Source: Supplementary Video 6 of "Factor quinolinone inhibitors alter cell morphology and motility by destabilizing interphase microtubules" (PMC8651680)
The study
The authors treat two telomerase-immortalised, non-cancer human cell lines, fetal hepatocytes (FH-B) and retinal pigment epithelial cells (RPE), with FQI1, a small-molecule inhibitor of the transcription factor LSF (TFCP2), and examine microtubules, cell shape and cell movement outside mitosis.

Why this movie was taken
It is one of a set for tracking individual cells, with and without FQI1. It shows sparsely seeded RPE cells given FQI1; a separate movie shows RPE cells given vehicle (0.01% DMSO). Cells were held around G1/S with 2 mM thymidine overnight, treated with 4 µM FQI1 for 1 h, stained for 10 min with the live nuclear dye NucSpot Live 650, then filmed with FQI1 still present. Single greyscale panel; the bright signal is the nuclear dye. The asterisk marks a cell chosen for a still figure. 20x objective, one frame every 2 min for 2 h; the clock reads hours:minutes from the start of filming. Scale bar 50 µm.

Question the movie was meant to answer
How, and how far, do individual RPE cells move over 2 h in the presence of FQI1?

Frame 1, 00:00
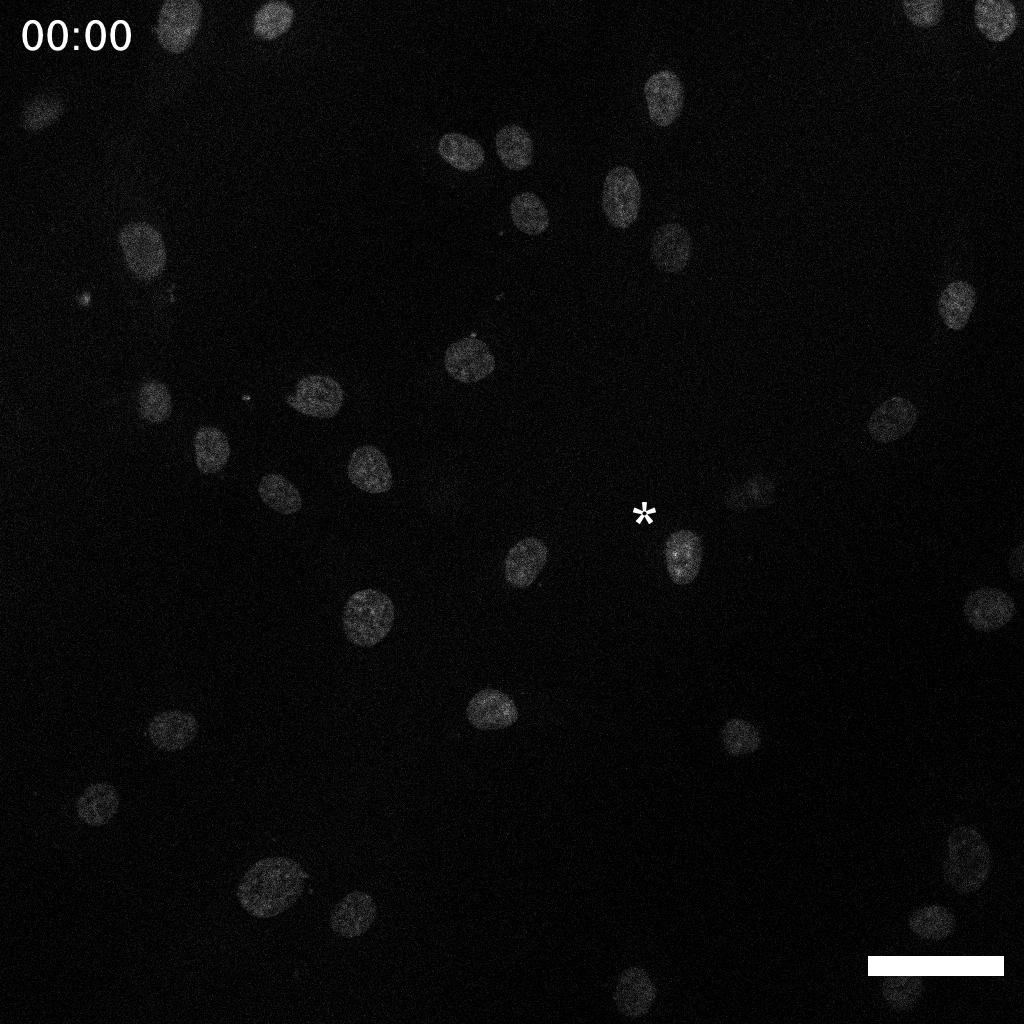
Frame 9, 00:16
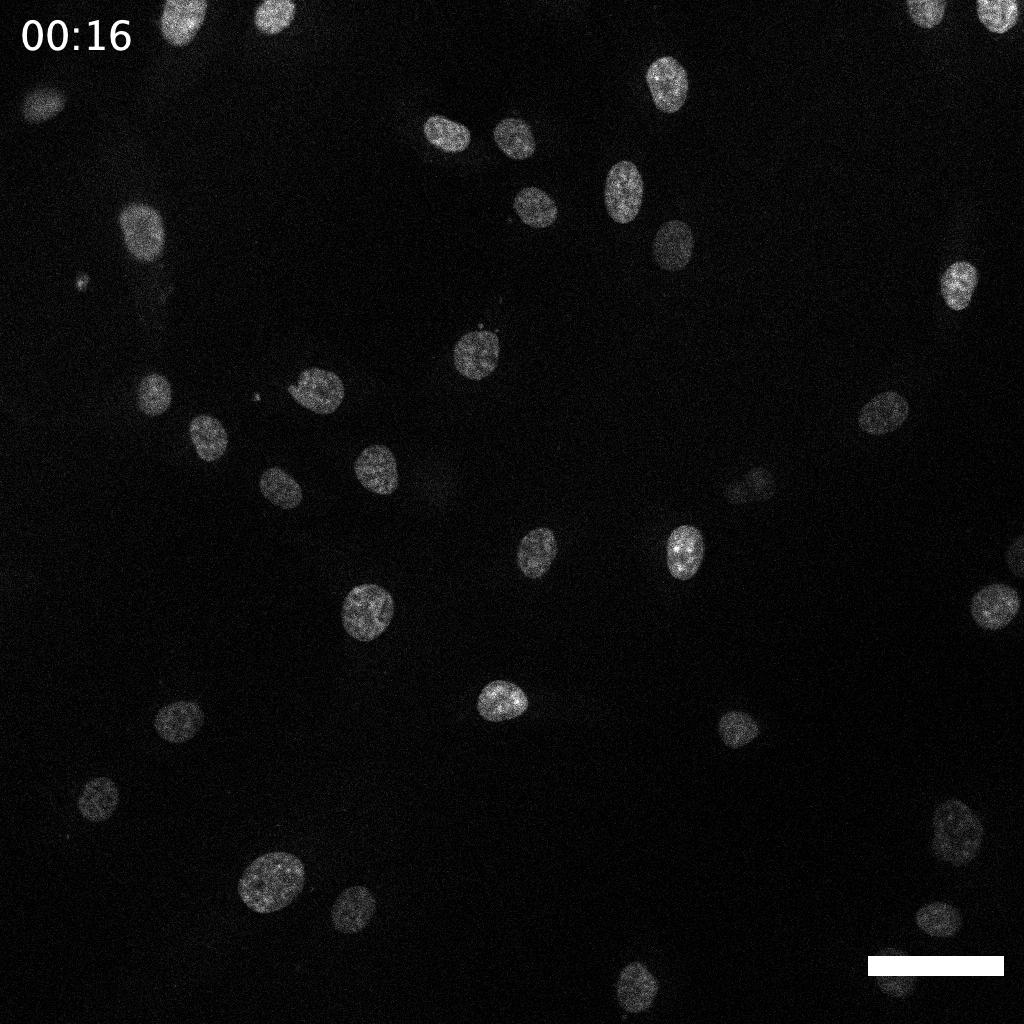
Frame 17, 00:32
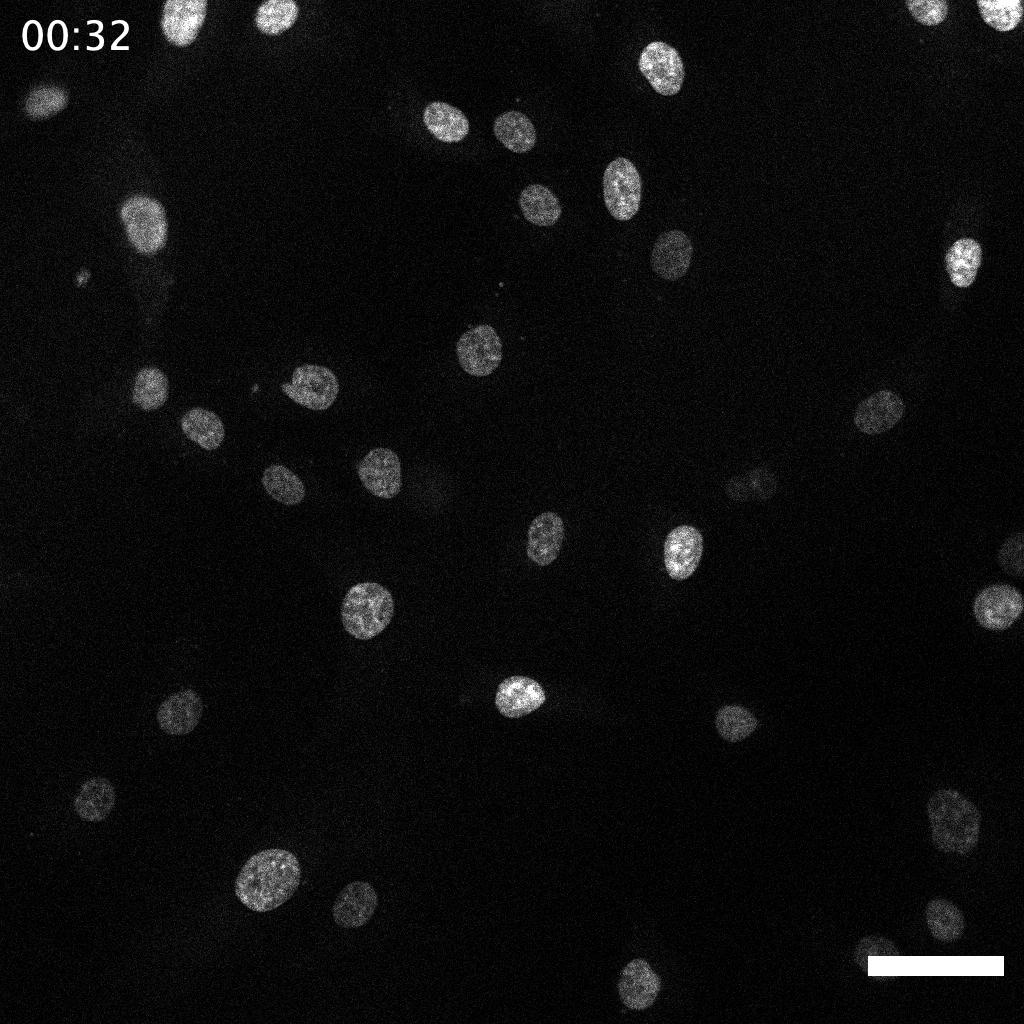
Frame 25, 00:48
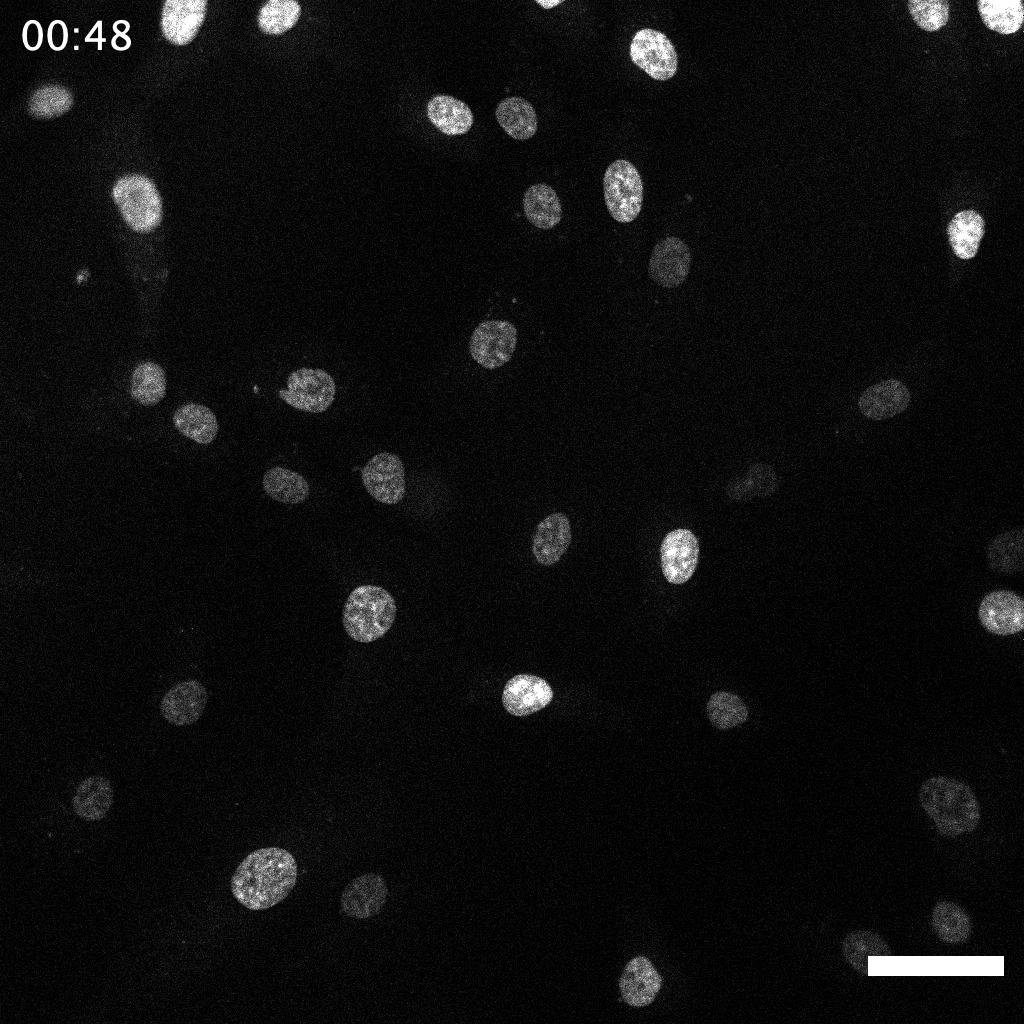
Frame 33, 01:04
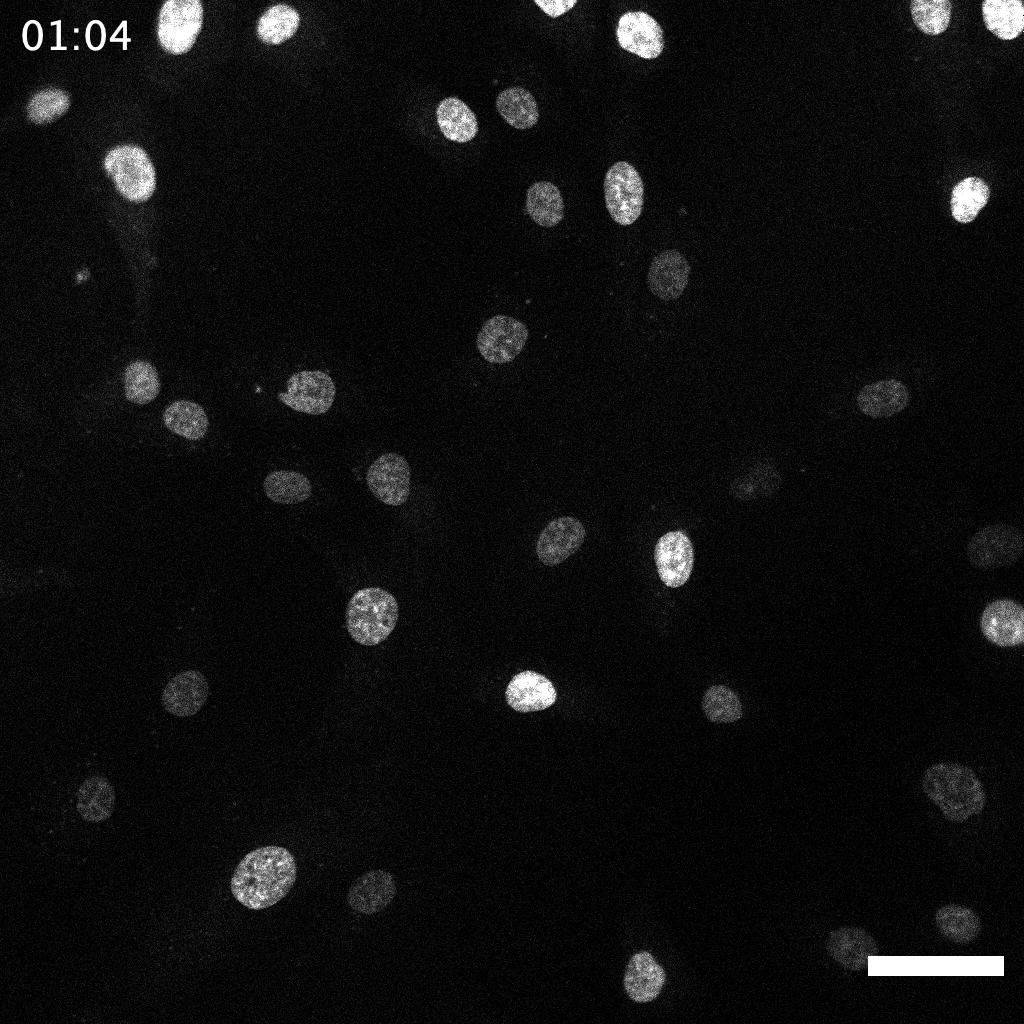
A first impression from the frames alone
A satellite speck stays in line with the pointed nucleus's tip while the gap closes from about 16 µm to about 3 µm. Frames: a compact speck lies off the tip from the start, and the tip points at it throughout. The tip-to-speck gap shrinks gradually, roughly 16 µm at 00:00, 11 µm at 00:32, 8 µm at 01:04, 5 µm at 01:36 and 3 µm at 02:00 (read from the contact-sheet close-ups). Most of the closure is the nucleus creeping tipward, with a smaller shift of the speck toward it. The notes treat the tip as a lasting shape or a weak local pull and do not mention the speck. Known: lagging or bridging chromatin can leave a micronucleus and a deformed parent nucleus, and a thin chromatin bridge can draw out a nuclear tip. Inference: the speck may be a micronucleus or bridge remnant tethered to the tip. It could instead be a dye-filled lysosome near a centrosome that pulls on the nucleus, or debris the nucleus happens to approach. Because tip and speck are present at 00:00, they may predate the drug.

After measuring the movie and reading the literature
Pointed nucleus nears a speck; no tether found
In one cell a pointed nucleus slowly creeps up to a bright speck, but the speck jiggles on its own, does not brighten as the nucleus does and shows no visible thread, so it is more likely an ordinary vesicle or particle than a tethered piece of chromatin, although no marker was used to identify it.

Identity cannot be settled here: there is no histone, lysosome or centrosome marker, no unstained control, and no known micronucleus to serve as a positive control. This is one speck beside one nucleus.

What is seen. Near a pointed nucleus a compact speck persists through all 61 frames, and the gap between them shrinks from 14.9 to about 3 µm. After drift correction the nucleus moved about 9 µm and the speck about 2 µm net toward it. Two parts of the note fail. Closure is not gradual: the first 3.6 µm comes from the speck, which then partly retreats. The tip does not hold its aim: the bearings of tip and speck end about 13 degrees apart and are negatively correlated, though part of the early swing may be the tip-finder on a blunt lobe.

What was tested. A micronucleus drawn by, or drawing, the tip should gain dye with its nucleus, or show a thread, or alter the tip. The speck's flux changed 0.94-fold while the nucleus rose 1.43-fold; a synthetic speck that followed the nucleus read 1.37-fold. A thread along the tip-speck axis gave 0.02 +/- 0.27 grey levels over 33 frames, and injected threads of one to three levels were recovered. The tip protrudes about 2.2 µm throughout. The speck jitters far beyond measurement noise and more than the nucleus over 2 min, but stays bounded over 40 min.

What goes against me. Flat flux is not decisive. Of 37 cleanly tracked puncta in four movies, 25 stayed below a 1.3-fold rise and 12 did not; all four RPE tracks (three objects) stayed below, the risers being in FH-B cells. A small DNA fragment already full of dye would also look flat. Speck and nucleus steps correlate weakly (r=0.34 in x, 0.15 in y), which shared cell motion or a slack link could produce. A faint or out-of-focus thread remains possible.

What is inferred. I think an ordinary motile particle, perhaps a vesicle, is the likeliest reading (about 65%). A neighbouring nucleus has a punctum that touches and leaves it. A particle near the centrosome, which the authors say is mostly anterior in directionally migrating RPE cells, would also explain the approach, but is untested. A drug effect is untested too; the tip and speck exist at 00:00, after an hour of FQI1.

The paper does not mention it (S5c,d is this experiment). The nearest paper opened, on stalked interphase buds, shows DNA and a stalk; neither was found here. I count nothing new as established. Low interest.

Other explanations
(a) Micronucleus or bridge remnant tethered to the tip, about 8%. For: same side, persistence, step correlation above. Against: no thread within the detection limit (about 1 grey level, in focus), flat flux, unchanged tip, diverging bearings. An out-of-focus, very thin or slack thread is not excluded.
(b) Untethered DNA fragment or micronucleus, about 7%. For: compact, nuclear-dye channel. Against: flat flux, pair-like look; not excluded if it filled early or is ruptured.
(c) Centrosome-associated vesicle(s), with the nucleus following the microtubule centre, about 12%. For: bounded motion, nuclear approach, and the source text says the centrosome is mostly anterior in unidirectionally migrating RPE cells. Against: no marker, tip does not lengthen. Untested.
(d) Debris that the nucleus approaches, about 8%. Firmly fixed debris is against the data (3.6 µm travel in 12 min, real jitter); loosely held debris is not excluded.
(e) Imaging artefact: negligible. Drift measured; highest speck pixel in the sampled table 177 of 255, so flat flux there is not clipping.

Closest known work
PMC3206950 (opened passages), the nearest: interphase nuclear buds/micronuclei joined to the nucleus by a thin chromatin stalk, filmed live in COLO 320DM cells. Same: a satellite beside an interphase nucleus. Differs: DNA-positive with a visible stalk; here neither was shown. PMC2851613 (opened passages): micronuclei and buds from lagging chromatin and bridges in HeLa H2B-GFP; same candidate origin, but histone-labelled. PMC4600740 (opened passages): far-red DNA stains differ in cytoplasmic background; not NucSpot, and no vesicles described in the passages read. PMC8863768 (abstract only): B-cell nuclear groove faces the MTOC and lysosomes; different cells and setting. A search for NucSpot Live 650 gave no paper on its puncta (titles and openings only). What is left as new: nothing established, only one untested example of a nucleus approaching an unidentified speck.

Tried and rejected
Alignment as a general feature: 12 detected spots by 7 of 35 nuclei in the main movie deviate 4 to 89 degrees from the long direction of the nucleus; 6 spots by 4 of 29 nuclei in RPE DMSO deviate 10 to 66 degrees (angles folded to 0-90). The 4-degree case is this one and was picked by eye. Two other nuclei that looked pointed with a speck at frame 1: one 'tip' was a separable punctum, the other a small spur gone within a few frames. Withdrawn: the first draft used two bodies in Video 3 that brighten as 'DNA-like bodies'; viewed directly they are ordinary whole nuclei, so they show only that nuclei brighten. Withdrawn: puncta being flat as a rule (a check shows a mixture). A check's late fluxes for weak spots are sometimes captured by nuclei and are not used. In a check the two main-movie tracks merge on one cluster, so RPE gives 4 tracks but 3 objects; 8, 2, 34 and 15 candidates gave 2, 2, 25 and 8 clean tracks, and lost tracks are not evidence. A check failed and a check returned no text.

